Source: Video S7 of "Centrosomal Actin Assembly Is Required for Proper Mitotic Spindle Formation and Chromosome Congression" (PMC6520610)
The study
The authors film actin, microtubules and chromosomes in cultured mammalian cells entering mitosis, and use inhibitors of actin nucleators to test what actin assembly does at this stage.

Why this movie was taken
It is the Arp2/3 inhibition condition, to be compared with DMSO and with the formin inhibitor SMIFH2. A live NIH 3T3 mouse fibroblast is treated with CK-666, a small-molecule Arp2/3 complex inhibitor, at 00:00. Confocal imaging; three panels show the same field: left, endogenous actin (sAC, shuttling anti-actin nanobody, green); middle, microtubules (mCherry-β-tubulin, red); right, DNA (SiR-DNA, magenta). The clock is min:s and runs from 00:00 to 19:00; 115 frames, so about 10 s apart if evenly spaced. Scale bar 5 µm.

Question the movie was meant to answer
With CK-666 present, what happens to actin, microtubules and chromosomes, where and when, as the cell goes through mitotic entry?

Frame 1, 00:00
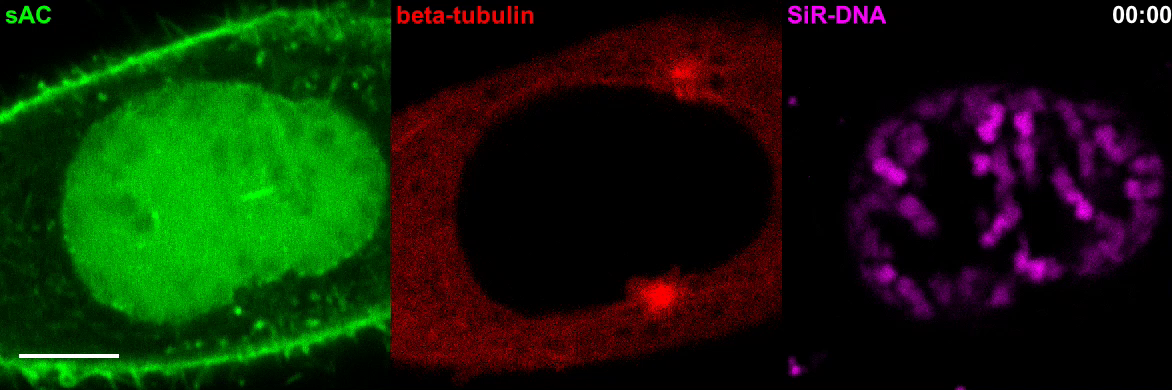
This NIH 3T3 fibroblast is in prophase, with its nucleus still sealed. Its chromosomes have condensed into short, thick segments, many lying against the nuclear rim. Tubulin remains shut out of the nucleus, so the envelope still works as a barrier. The duplicated centrosomes have already moved to opposite sides of the nucleus, each a compact tubulin focus, and the envelope is indented beside one of them. In other cells, dynein and microtubules pull on the envelope there before it breaks down; that probably explains this dent.

The sAC nanobody binds endogenous actin and shuttles through nuclear pores. The even nuclear glow is therefore probably free probe and probe on unpolymerized actin. Condensed chromosomes leave little room for it and show as dim patches, while local structures brighter than the pool suggest filaments. A short, straight rod inside the nucleus and a smaller spot beside one chromosome fit that description. Outside, actin lines the cortex and fills thin protrusions.

Once the envelope opens, microtubules must capture chromosomes, and actin may help by assembling around them or at the spindle poles. Arp2/3 nucleates branched networks; formins build unbranched filaments. CK-666, listed as added now, asks which of these steps need Arp2/3. The structures present at this moment probably formed before the drug could act, so this is the baseline.

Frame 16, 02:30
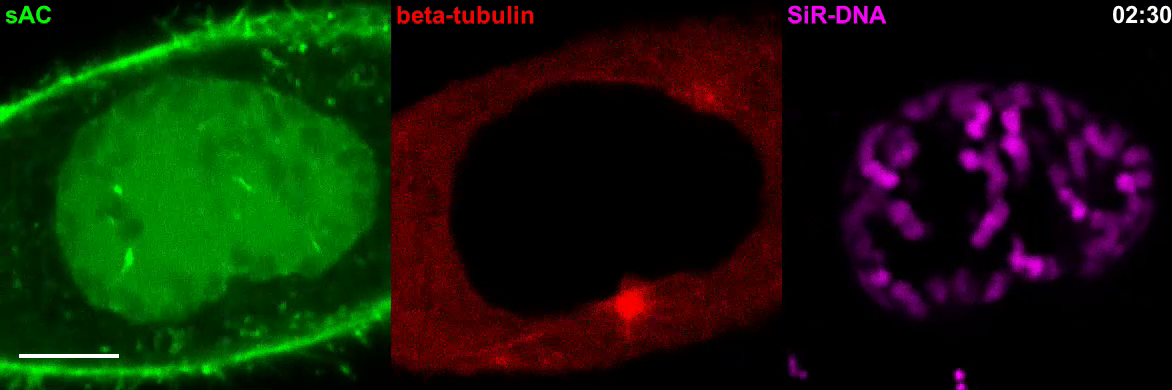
The cell is still in prophase behind an intact barrier. Tubulin stays out of the nucleus, and the condensed chromosomes hold nearly the same arrangement, so microtubules cannot yet reach them.

Inside the nucleus, actin structures behave in two ways. Some are short-lived or mobile: the first rod is gone within about 20 s, a differently angled one is present at 00:50, and by 02:30 short rods lie in several places. Another stays put: a small rod or spot beside one chromosome is present from about 01:00 and still there at 02:30, as if anchored. The mobile ones may assemble and disassemble, or tumble through the optical section; one plane cannot separate these. If the drug is already active, their presence suggests Arp2/3 is not essential for them; formins are one plausible alternative nucleator.

The diffuse nuclear sAC pool dims steadily, by about a quarter, while the cortex stays bright. Probe export or leakage through pores that are starting to disassemble could do this, but so could bleaching, and the cytoplasm does not clearly brighten. The centrosome in the dent moves nearly 2 µm along the envelope, still anchored close to it.

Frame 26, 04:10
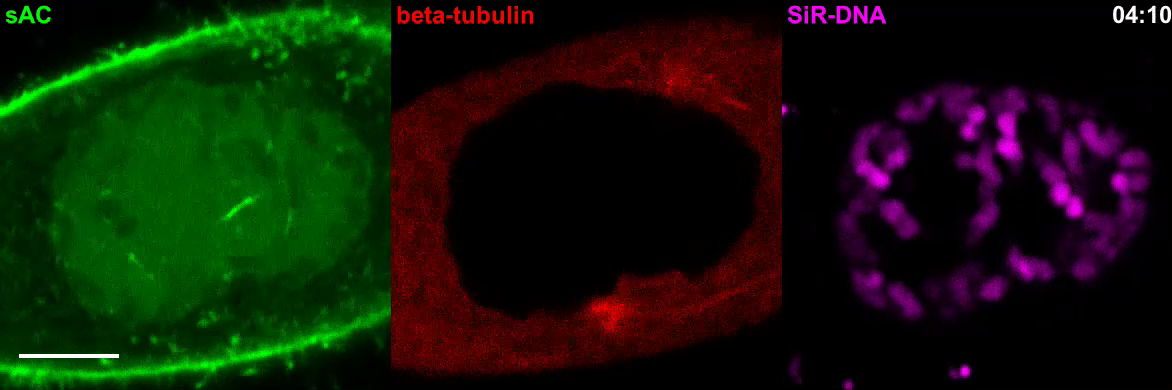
The nucleus is losing its concentrated sAC pool while still excluding tubulin, so the envelope remains a barrier to tubulin although transport of the smaller probe may be changing. The nuclear glow falls markedly while the cortex stays at least as bright, making bleaching alone less likely. In other cells, pores disassemble in steps before the envelope opens; early pore changes or faster export could release this probe first, though the cytoplasm still does not clearly brighten.

Intranuclear actin persists. Near the nuclear centre, a structure appears in turn as a short rod, a round spot (02:50–03:00), then rods at several angles, the last roughly 2 µm long at 04:10. This favours a rod or small bundle tumbling through the optical section, although growth or replacement is possible.

Chromosomes largely hold position. Both centrosomes stay by the envelope, with a few linear microtubules around them; their changing brightness probably reflects focus. No actin has assembled around the chromosomes yet.

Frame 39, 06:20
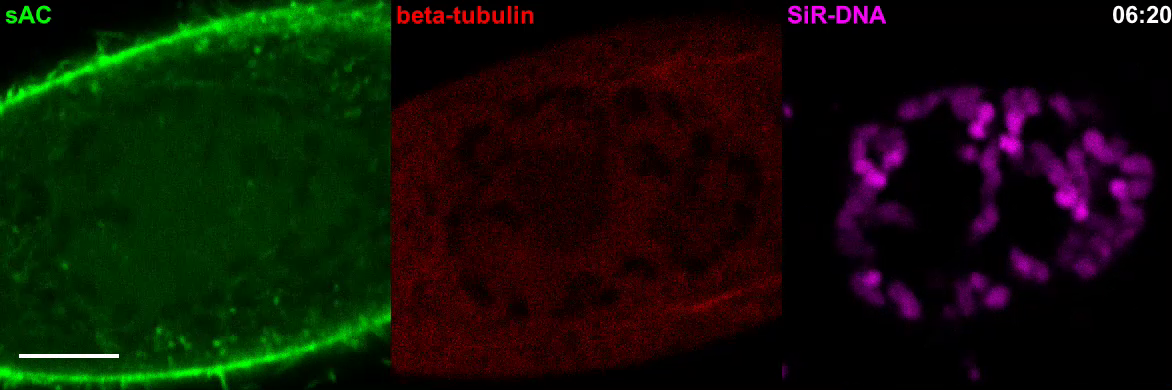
The nuclear envelope loses its barrier function during this interval: NEBD is under way. Tubulin is excluded until about 05:00, seeps in faintly at 05:20–05:40, then rises faster, and by 06:20 it nearly matches the cytoplasm, leaving the chromosomes as unlabelled voids. Soluble tubulin should cross a nucleus this size within seconds, so frames 10 s apart would miss an inward wave. The useful evidence is the slow filling, over more than a minute: entry is limited by the barrier, as expected from many leaking pores or small gaps rather than one wide tear. The smaller sAC probe left before tubulin entered, which supports the idea of stepwise pore disassembly.

The incoming tubulin also outlines a DNA-free body about 4 µm across that holds only about 60% as much tubulin as its surroundings. It is probably a nucleolar remnant that has not yet dispersed.

Short actin rods are still present at 05:20 and 06:00 but are not clear at 06:20, so they may disassemble or drift away. A thin, incomplete actin line appears along one side of the nuclear rim at 06:10–06:20; in human cells, actin on the envelope surface peaks around NEBD (PMC6634967). No actin gathers among the chromosomes themselves.

The chromosomes keep their peripheral ring, and no microtubules visibly reach them. The centrosomes are probably out of focus; only linear microtubules remain alongside the former nucleus.

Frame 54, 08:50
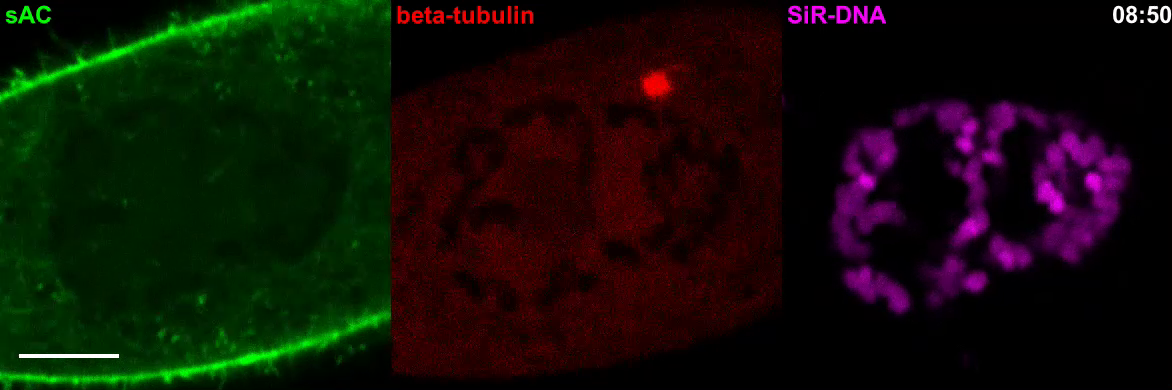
The former nucleus is now permeable but still a distinct compartment. Tubulin not only equalizes but is 25–40% higher there than in the cytoplasm, without forming fibres. In worm oocytes, membrane sheets around the spindle region exclude organelles and leave more room for soluble tubulin (PMC11222656); that probably applies here. Over the same time the sAC signal inside falls to about 80% of the cytoplasm, leaving a sharp-edged dark area. Actin-rich cytoplasm has therefore not simply mixed in. The probable nucleolar remnant shrinks but persists.

The chromosome ring contracts: its area in this plane drops about 15%, mostly between 06:40 and 08:00, and most visibly at one end. No microtubules visibly reach the chromosomes. In human cells, an actomyosin layer on envelope remnants pulls chromosomes inward just after breakdown even without microtubules (PMC6634967), so a similar pull is a reasonable guess. Here only a thin, partial actin line is seen at the rim, until about 06:50.

Inside, actin is limited to specks until 08:40, when a filament about 2 µm long appears in a chromosome-free gap. One centrosome comes into view by 07:10 and brightens, but carries no aster and no sAC focus. In the companion film that file order makes the DMSO control, a star of actin and then a microtubule aster form at the centrosome within two minutes of breakdown. That contrast fits a need for Arp2/3, although it rests on single cells.

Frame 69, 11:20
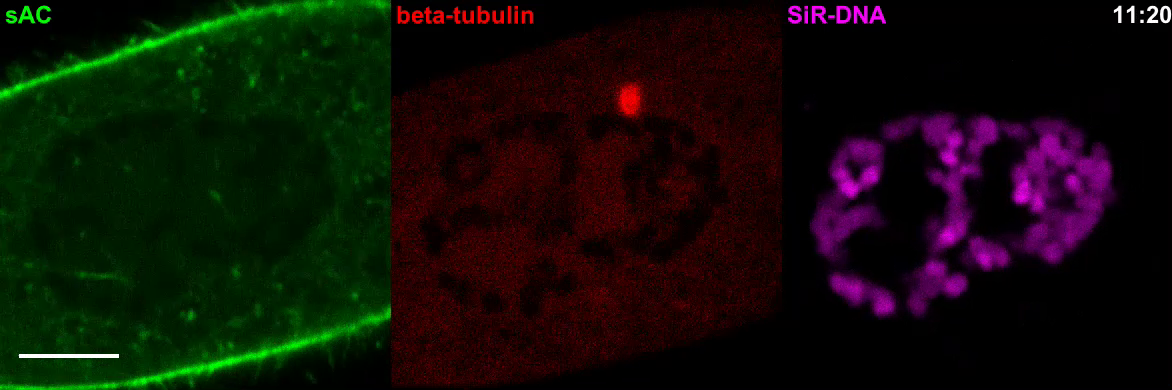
The cell has stalled in arrangement, if not in state: about five minutes after tubulin flooded in, its chromosomes still form a peripheral ring, with no spindle among them and no congression. The chromosomes, the actin-poor compartment and the visible centrosome drift together by roughly 1 µm while the cortex barely moves. This suggests that membrane remnants or matrix, perhaps with unseen microtubules, still hold them as a unit. The early contraction of the ring has stopped. The centrosome stays a compact focus without fibres; its elongation by 11:00 could be a changing aster or a tilt in focus. The probable nucleolar remnant keeps shrinking, so disassembly of nuclear structures continues.

Actin filaments become longer and more frequent inside the compartment: short ones at 09:00–09:20, others in the gap between chromosome groups at 10:20 and 11:00, and a line about 3 µm long near the edge at 11:20. If CK-666 is active, these unbranched-looking structures may not need Arp2/3; formins are one candidate.

At the same stage the probable DMSO cell has a large aster, with actin at its centre and the chromosomes gathered around it. This cell has neither, and no sAC focus marks its centrosome. That points toward Arp2/3, but with one cell per condition, and one plane that could miss spindle microtubules, it is not proof.

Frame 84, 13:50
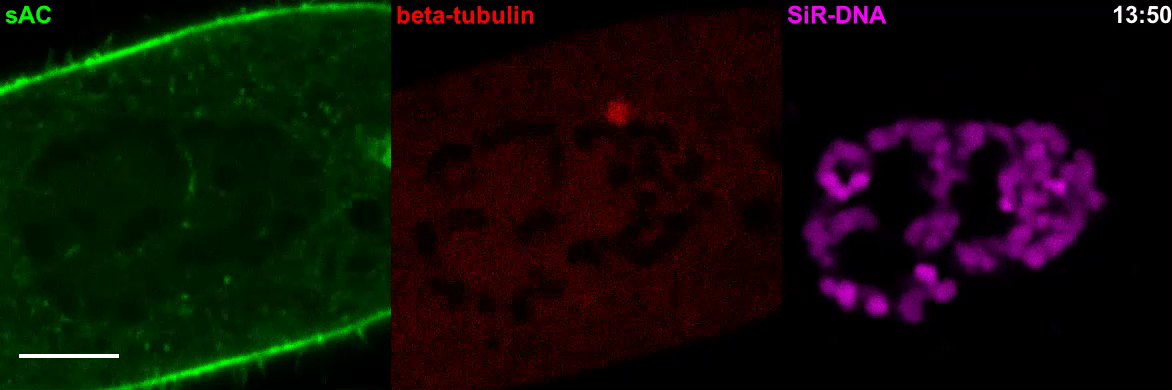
The former nucleus remains a separate compartment more than seven minutes after it admitted tubulin. Tubulin inside is still nearly 30% above the cytoplasm and sAC still 15–20% below it, so whatever membrane or matrix bounds this space has not dispersed. What does disappear is the tubulin-poor body inside it, which fades by about 13:20. If it is a nucleolar remnant, nuclear disassembly is still advancing while the spindle is not.

Thin actin filaments keep appearing. One near the edge lasts from 11:20 to about 12:10, several appear at 12:20 and 13:20, and one about 3 µm long occupies the chromosome-free gap beside the central chromosome column from 13:20 to 13:50. So they last tens of seconds before they turn over or leave the plane. No shell or network encloses the chromosomes, and no sAC focus marks the centrosome.

The chromosomes keep their ring, although the central column loosens, its lower part becoming a separate clump. A small tubulin spot or streak among the clustered chromosomes recurs from about 11:30 and may mark the first microtubules there, but no spindle forms in this plane. The centrosome dims and edges toward the ring, and a faint focus on the opposite side could be its partner; focus may explain both.

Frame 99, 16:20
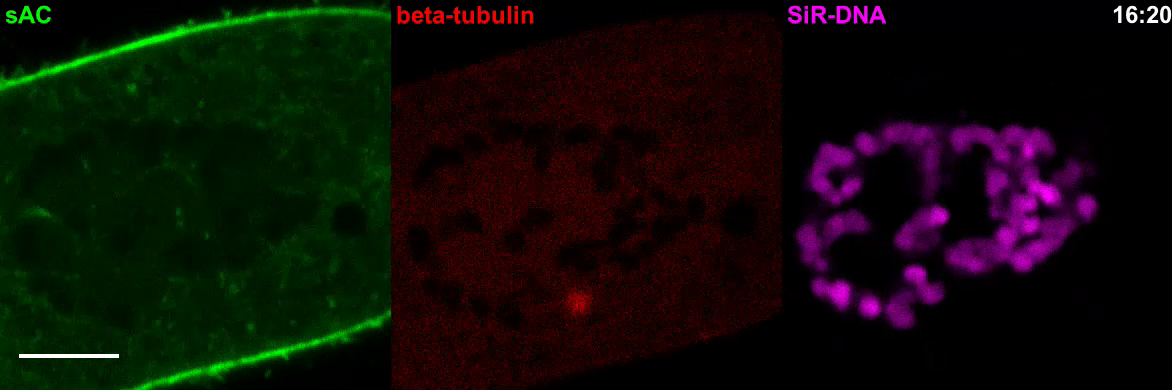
The cell still has not built a visible spindle or congressed its chromosomes, about ten minutes after tubulin flooded in. Its second centrosome is now clear: the first fades while a focus strengthens across the ring, and both are visible at 14:40, so these are two centrosomes about 10 µm apart. Their opposite brightness changes probably reflect tilt of the pair or a focal shift. Since the centrosomes already lie on opposite sides, what is missing is microtubule growth from them rather than their separation.

A short tubulin line and then spots persist among the clustered chromosomes from 14:20 to 15:00, strengthening the case for some local microtubules. That cluster loosens and one chromosome fades, through small movements or the same focal change.

Long, curved actin filaments keep appearing at new places inside the ring within 20–30 s, one about 5 µm long at 15:10, so filament formation or movement continues without an enclosing shell. The compartment remains actin-poor and tubulin-rich.

In the companion film that file order makes the formin-inhibitor (SMIFH2) condition, two large asters gather the chromosomes into a compact mass within six to seven minutes of tubulin entry. The stall here is therefore not a general result of inhibitor treatment or of imaging these three labels, which favours an Arp2/3-linked defect, though each condition is one cell.

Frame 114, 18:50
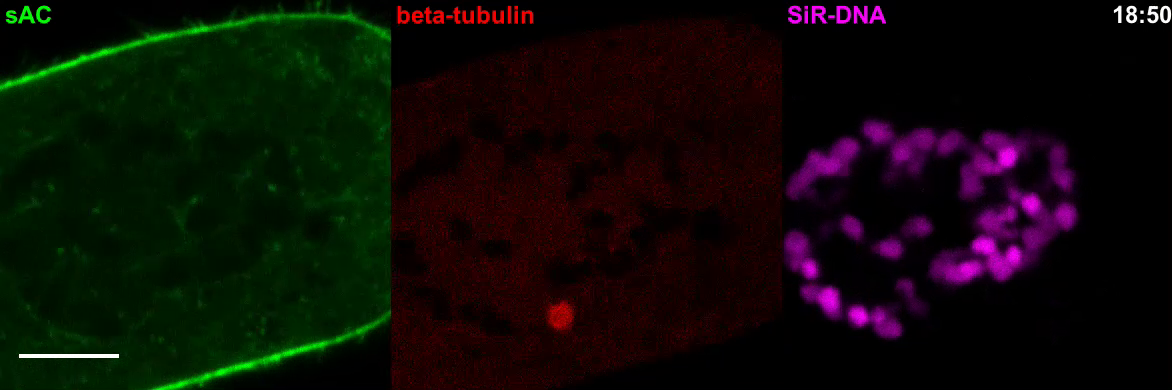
Over twelve minutes after tubulin flooded in, the cell still has a prophase-like chromosome ring and no visible spindle. The centrosome beside the ring becomes a brighter, compact tubulin focus by 17:10, through recruitment of tubulin or better focus, but no microtubules are seen running from it to the chromosomes. Its partner is not visible in this plane.

Chromosomes, centrosome and a nearby vacuole-like body all drift a little under 1 µm the same way, while the cortex curves inward at one end, so the cell itself is probably shifting or beginning to retract. The central chromosome column fades and the elongated body beneath it gradually resolves into two spots. Chromosomes become more separate and fill less of the ring; slight movement, tilt or further compaction explains this better than congression.

Actin is most conspicuous now. Curved filaments at 16:40 are followed at 18:00–18:40 by two straight arms, the longer about 5 µm, meeting at nearly a right angle inside one end of the ring; they last some 40 s and are gone by 18:50, when a small star lies elsewhere. Crossing filaments could mimic branches, so these do not prove residual Arp2/3 activity. They do show that this cell can build long filaments among its chromosomes; what it lacks is an actin focus at the centrosome, which the probable DMSO cell makes soon after envelope breakdown.

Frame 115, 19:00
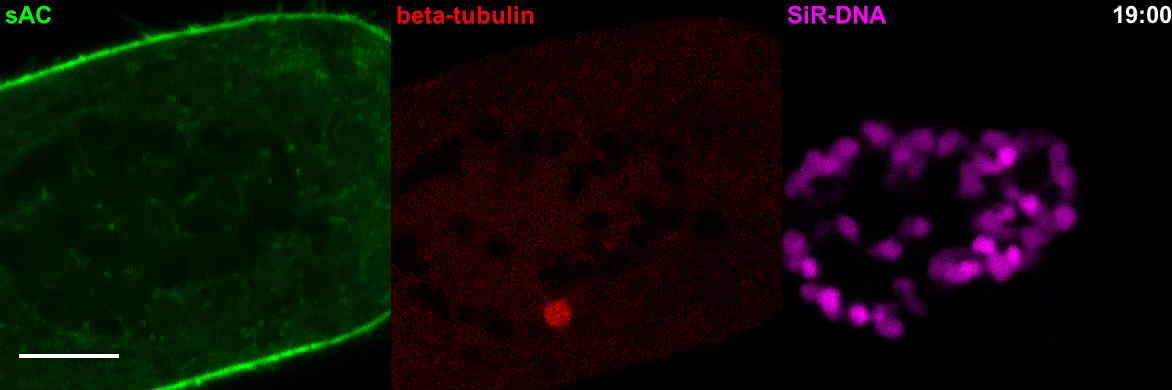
The cell ends the movie in the same arrested-looking arrangement: nearly 13 minutes after tubulin flooded in, its chromosomes hold their ring, with no spindle or congression in this plane. Over these 10 s the chromosomes and centrosome move no more than normal jitter. Only actin changes: the small star inside the ring is gone and short specks lie elsewhere, so these structures turn over or leave the plane within seconds.

The centrosome remains a round tubulin focus without visible fibres, so it probably nucleates few microtubules, or too few to show above soluble tubulin. No clear sAC focus coincides with it in either frame. In the probable DMSO cell, actin and microtubules build up together at the centrosome after breakdown. In HeLa cells leaving mitosis, by contrast, centrosomal Arp2/3 actin accompanies a loss of microtubules (PMC6545563), so the relation probably depends on the stage.

If CK-666 is active, envelope breakdown, cortical actin and internal filaments do not need acute Arp2/3 activity. Loss of centrosomal actin could hinder spindle assembly here, but damage from light or an off-target effect in this one cell could also stall it.

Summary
Mitotic entry must turn a sealed nucleus into a spindle that microtubules build and chromosomes join. This cell completes the opening step but shows no later assembly in this plane.

At 00:00 it is in prophase, with condensed chromosomes, tubulin excluded, opposed centrosomes and short intranuclear actin rods. By 04:10 the nucleus has lost most of its concentrated sAC pool while still excluding tubulin. The envelope fails as a barrier between about 05:00 and 06:30, when tubulin seeps in over more than a minute. The chromosome ring then contracts by about 15% in area (06:40–08:20) and stops. The former nucleus stays tubulin-rich (25–40% above cytoplasm) and actin-poor to the end, probably bounded by membrane remnants. A DNA-free, tubulin-poor body inside it, probably a nucleolar remnant, takes until about 13:20 to fade.

Centrosomes about 10 µm apart appear alternately as the focal plane or the pair shifts, each a compact focus without an aster. Actin filaments come and go among the chromosomes from 08:40, reaching about 5 µm by 15:10 and 18:10. At 19:00 the chromosomes still form a ring, displaced along with the centrosome. No spindle, congression or enclosing actin shell is visible, and no sAC focus marks a centrosome. The cortex stays actin-rich throughout.

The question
In this cell, envelope breakdown, cortical actin and internal filaments continue, but the centrosomes gather no visible actin and no asters, and the chromosomes do not congress for nearly 13 minutes (08:50, 11:20, 16:20, 19:00). Companion films, identified by file order, sharpen this. The probable DMSO cell forms an actin star and a microtubule aster at its centrosome within two minutes of breakdown and has gathered its chromosomes by five. The probable SMIFH2 cell builds two asters and a compact chromosome mass within seven. The comparison fits a need for Arp2/3, but not for SMIFH2-sensitive formins, in centrosomal actin and early spindle assembly.

The movie cannot show cause. It is one cell per condition, treatments are inferred from file order, one plane may miss microtubules, and light damage or off-target drug effects could stall mitosis. It also ends too early to separate delay from arrest.

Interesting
1. The nucleus loses sAC before admitting tubulin, then holds more tubulin and less actin than the cytoplasm. The probable DMSO and SMIFH2 cells also lose sAC before tubulin enters, so that order is not a drug effect. Pores may open stepwise, after which membrane remnants exclude organelles and actin. The order is clear; the mechanism is moderately likely. Test with inert tracers of several sizes, plus nucleoporin and ER markers.

2. Actin rods appear inside the sealed nucleus, one staying beside a chromosome for about three minutes (01:00–04:00), and longer filaments form after breakdown. Rods also appear in the probable SMIFH2 cell, which weakens the idea that formins alone make them; the nanobody could also stabilize filaments. Their presence is sure, their origin a guess. Test with both inhibitors together, fast z-stacks and phalloidin in cells lacking the probe.

3. The centrosome is a compact tubulin focus without fibres, while small tubulin spots appear among chromosomes (11:30–15:00). Centrosomal growth may fail while some microtubules start locally. Another companion film, without an actin channel and with no treatment label, shows the same foci and uncongressed chromosomes for 27 minutes, so this is not unique to one cell. Confidence is moderate for the observation, low for the cause. Test with EB3 comets, γ-tubulin staining, reduced light and CK-666 washout.

